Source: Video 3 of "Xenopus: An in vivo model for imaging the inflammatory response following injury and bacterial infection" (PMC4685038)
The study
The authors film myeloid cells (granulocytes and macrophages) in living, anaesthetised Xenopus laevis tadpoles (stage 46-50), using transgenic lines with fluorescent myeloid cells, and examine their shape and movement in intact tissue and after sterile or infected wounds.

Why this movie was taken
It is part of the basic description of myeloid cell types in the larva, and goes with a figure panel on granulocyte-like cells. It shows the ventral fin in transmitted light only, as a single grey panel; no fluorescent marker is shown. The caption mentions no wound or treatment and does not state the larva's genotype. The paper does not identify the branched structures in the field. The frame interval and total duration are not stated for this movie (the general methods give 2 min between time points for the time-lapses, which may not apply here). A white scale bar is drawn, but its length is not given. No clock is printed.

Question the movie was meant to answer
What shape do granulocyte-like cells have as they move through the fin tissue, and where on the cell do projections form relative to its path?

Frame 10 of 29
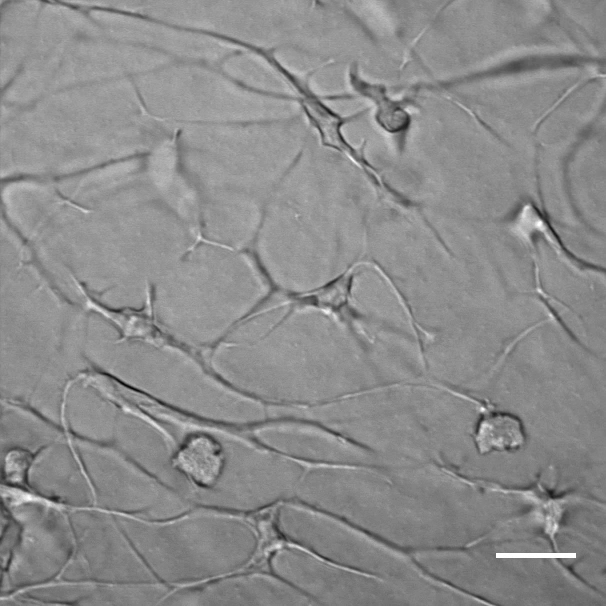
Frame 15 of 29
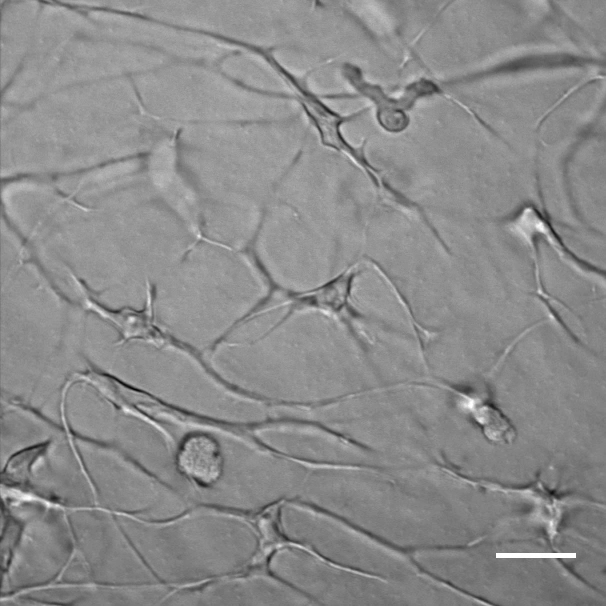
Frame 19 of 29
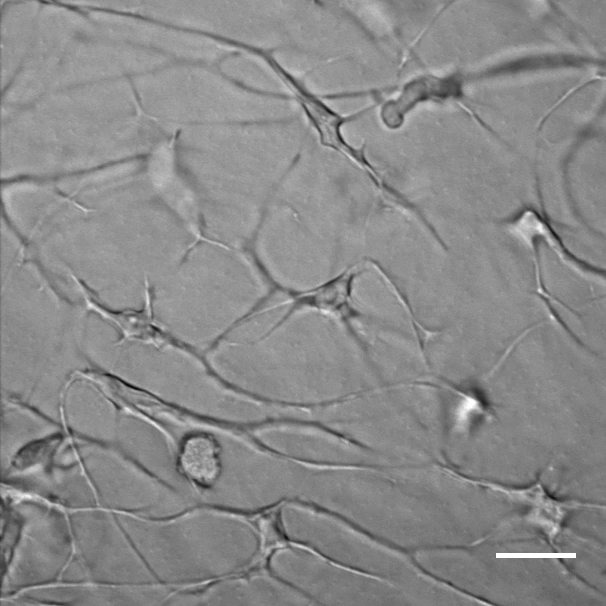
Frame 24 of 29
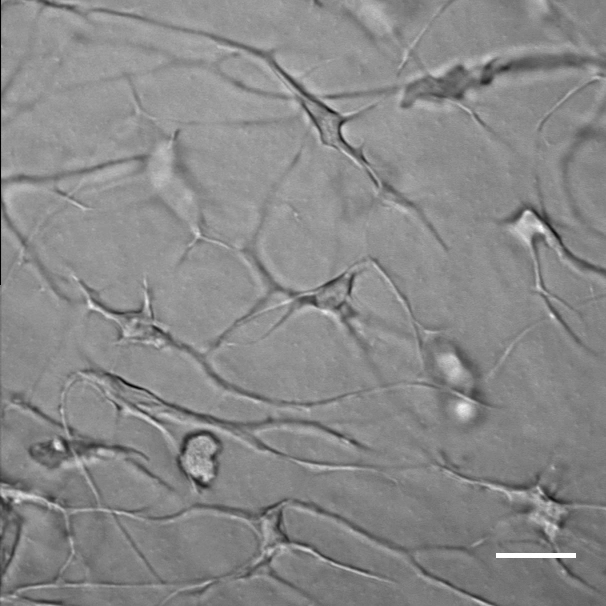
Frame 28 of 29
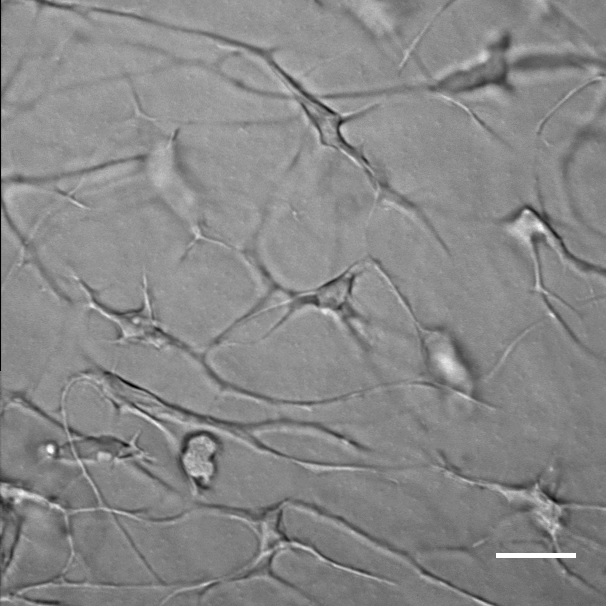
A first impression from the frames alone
Cell empties through narrow waists twice, first leaving the focal layer and then crossing the stromal process. Seen: a small bright bulge appears at the process tip (10-11) and the cell becomes hourglass-shaped (13). The granular side then empties (15-19) while a blurred bright arm grows. From 22 a second lobe appears on the other side of the process and fills as the first fades (24-28). Inference: the cell may transfer its contents through local constrictions, such as a gap in matrix or a fibre layer, rather than crawling as a whole. The change from sharp and granular to bright and blurred fits a move in depth. Leukocytes are known to make hourglass shapes when squeezing through pores, but no pore in intact fin stroma is mentioned in the background.

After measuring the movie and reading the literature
White blood cell pours out of focus
In a living tadpole fin, one round white blood cell beside a thin tissue-cell branch flows out of the focal plane past a spot that stays nearly still for a while and comes out on the other side of the branch, most simply because it is crawling between tissue layers.

What cannot be tested comes first: there is no z-stack, cell label or matrix label, so depth, volume transfer and any pore are inferences. The one runnable test of a fixed gate only half succeeds. The bright spot holds within about 1 um at five distinct time points (frames 13-19), then shifts about 2 um by frame 22.

What is seen is solid in 1 of 1 cell followed for this event. A round granular leukocyte, about 12 um across, beside the far end of a mesenchymal process leaves the focal plane while the stroma stays sharp and still. Its texture falls from 22.7 to 3.8, while a motionless granular neighbour keeps its own. The file has 19 distinct time points and no known interval.

A bright bead appears at the process in frames 10-12. By frame 13 the cell is a three-part string with a shallow neck, which fades within three time points. A blurred arm grows in frames 16-19 and is withdrawn. From frame 22 a second blurred lobe grows on the other side of the process, as a ball of about 4 um dims. Over six time points the lobe rises and the ball falls without exception. The first reader was right about this exchange.

The reading of two narrow waists needs trimming. The first is brief and lies about 5 um from the bright spot. The second is unresolved, because the dark gap is there before the lobe forms and after the ball has gone. A matrix gap is not shown.

Counts within this field are small. Three of three motile cells change focus, two show a clear near-stationary hub, and one shows an hourglass. The top cell runs the opposite optical way: a blurred comma shrinks, a knob swells, then it drains into two arms, one of which withdraws. A macrophage in mmc4 drains a slowly drifting rear knob with no focus change. That counts against a gate, since ordinary rear retraction gives the same picture. Of four other movies, none showed the passage, and only mmc4 could have.

The paper marks the first bulge as a projection in Fig. 1D and goes no further in the text and figures examined. The nearest opened work filmed zebrafish leukocytes squeezing through holes in skin collagen. What remains is a small further case in Xenopus, most simply a leukocyte crawling between planes. Z-stacks with labelled collagen, and whether other cells reuse the spot, would settle whether an opening exists.

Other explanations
(a) Fixed gap in a matrix or fibre layer, about 15%. For: spot held within about 1 um for five time points; hourglass at frame 13; arms radiating from one place; hub in the top cell. Against: two constrictions about 5 um apart in frame 13; shallow, brief neck; spot then shifts about 2 um and the ball rests there; mmc4 shows a similar knob with no gate; no matrix visible; 0 later cells use the site.
(b) Optical effect of a tilted or upright cell acting as a lens, about 5% for the whole sequence, about 50% as the source of the bright spot. For: bright/dark halo pair; dip present without two lobes. Against: the sharp frame-13 outline is in three parts.
(c) Refocus or drift: rejected.
(d) Two cells exchanging places, about 3%: nothing blurred before frame 10, no granular remnant.
(e) Lysis or engulfment, under 2%: a coherent motile body remains.
(f) Pulling on the process: no displacement seen at x=460 (y 392-395 in 17 of 19 time points, the two outliers being mis-picks of the bright ball); other columns were too noisy, so weak pulling is not excluded.

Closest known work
Nearest, opened: PMC6581915, zebrafish larvae: macrophages filmed squeezing through pre-existing holes in the collagen I layer in 5-30 min, and a neutrophil squeezing through collagen I at the myoseptum at 14 days. Same: leukocyte changing layer through a small local opening. Differs: labelled collagen, mostly beside pre-neoplastic skin. What is left as new is only an unlabelled view of one granulocyte-like cell doing something like it in Xenopus fin beside a mesenchymal process, without a demonstrated hole.
PMC12140350 (opened): neutrophils in zebrafish epidermis send protrusions first, then pass the body, deforming keratinocytes. Differs: fluorescence, epidermis, no passage out of the plane.
PMC6250837 (opened, review): neutrophils squeeze through low-expression regions of vascular basement membrane and interstitial matrix.
PMC4685038 (source, opened): marks the initial bulge as a projection.
Not opened, listing only: PMC3448630, neutrophils use and enlarge low-expression regions and pericyte gaps in vessel walls; PMC7033733, Xenopus tail myeloid lineage in regeneration.

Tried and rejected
Refocus and drift as cause. Duplicate frames recognised. Hinge fixed through frame 21: withdrawn, it holds only for 13-19. Ball fixed to frame 28: only measurable in 22-25. Second waist by line profile: dip not specific to the two-lobe state. Ridge picking of the process at x=420-450: too noisy. Mask-based widths contaminated by halos, replaced by dark-edge widths, unreliable at the frame-12 neck. Top-cell comma count contaminated after frame 12 by the cell's own arm. Left cell: blurred bright spot stays near (14-15,453-459) in frames 4-9 before it comes into focus, but the edge of the field cuts it, so no hub is claimed. Repeats in mmc2, mmc9, mmc12: still-frame views too coarse.

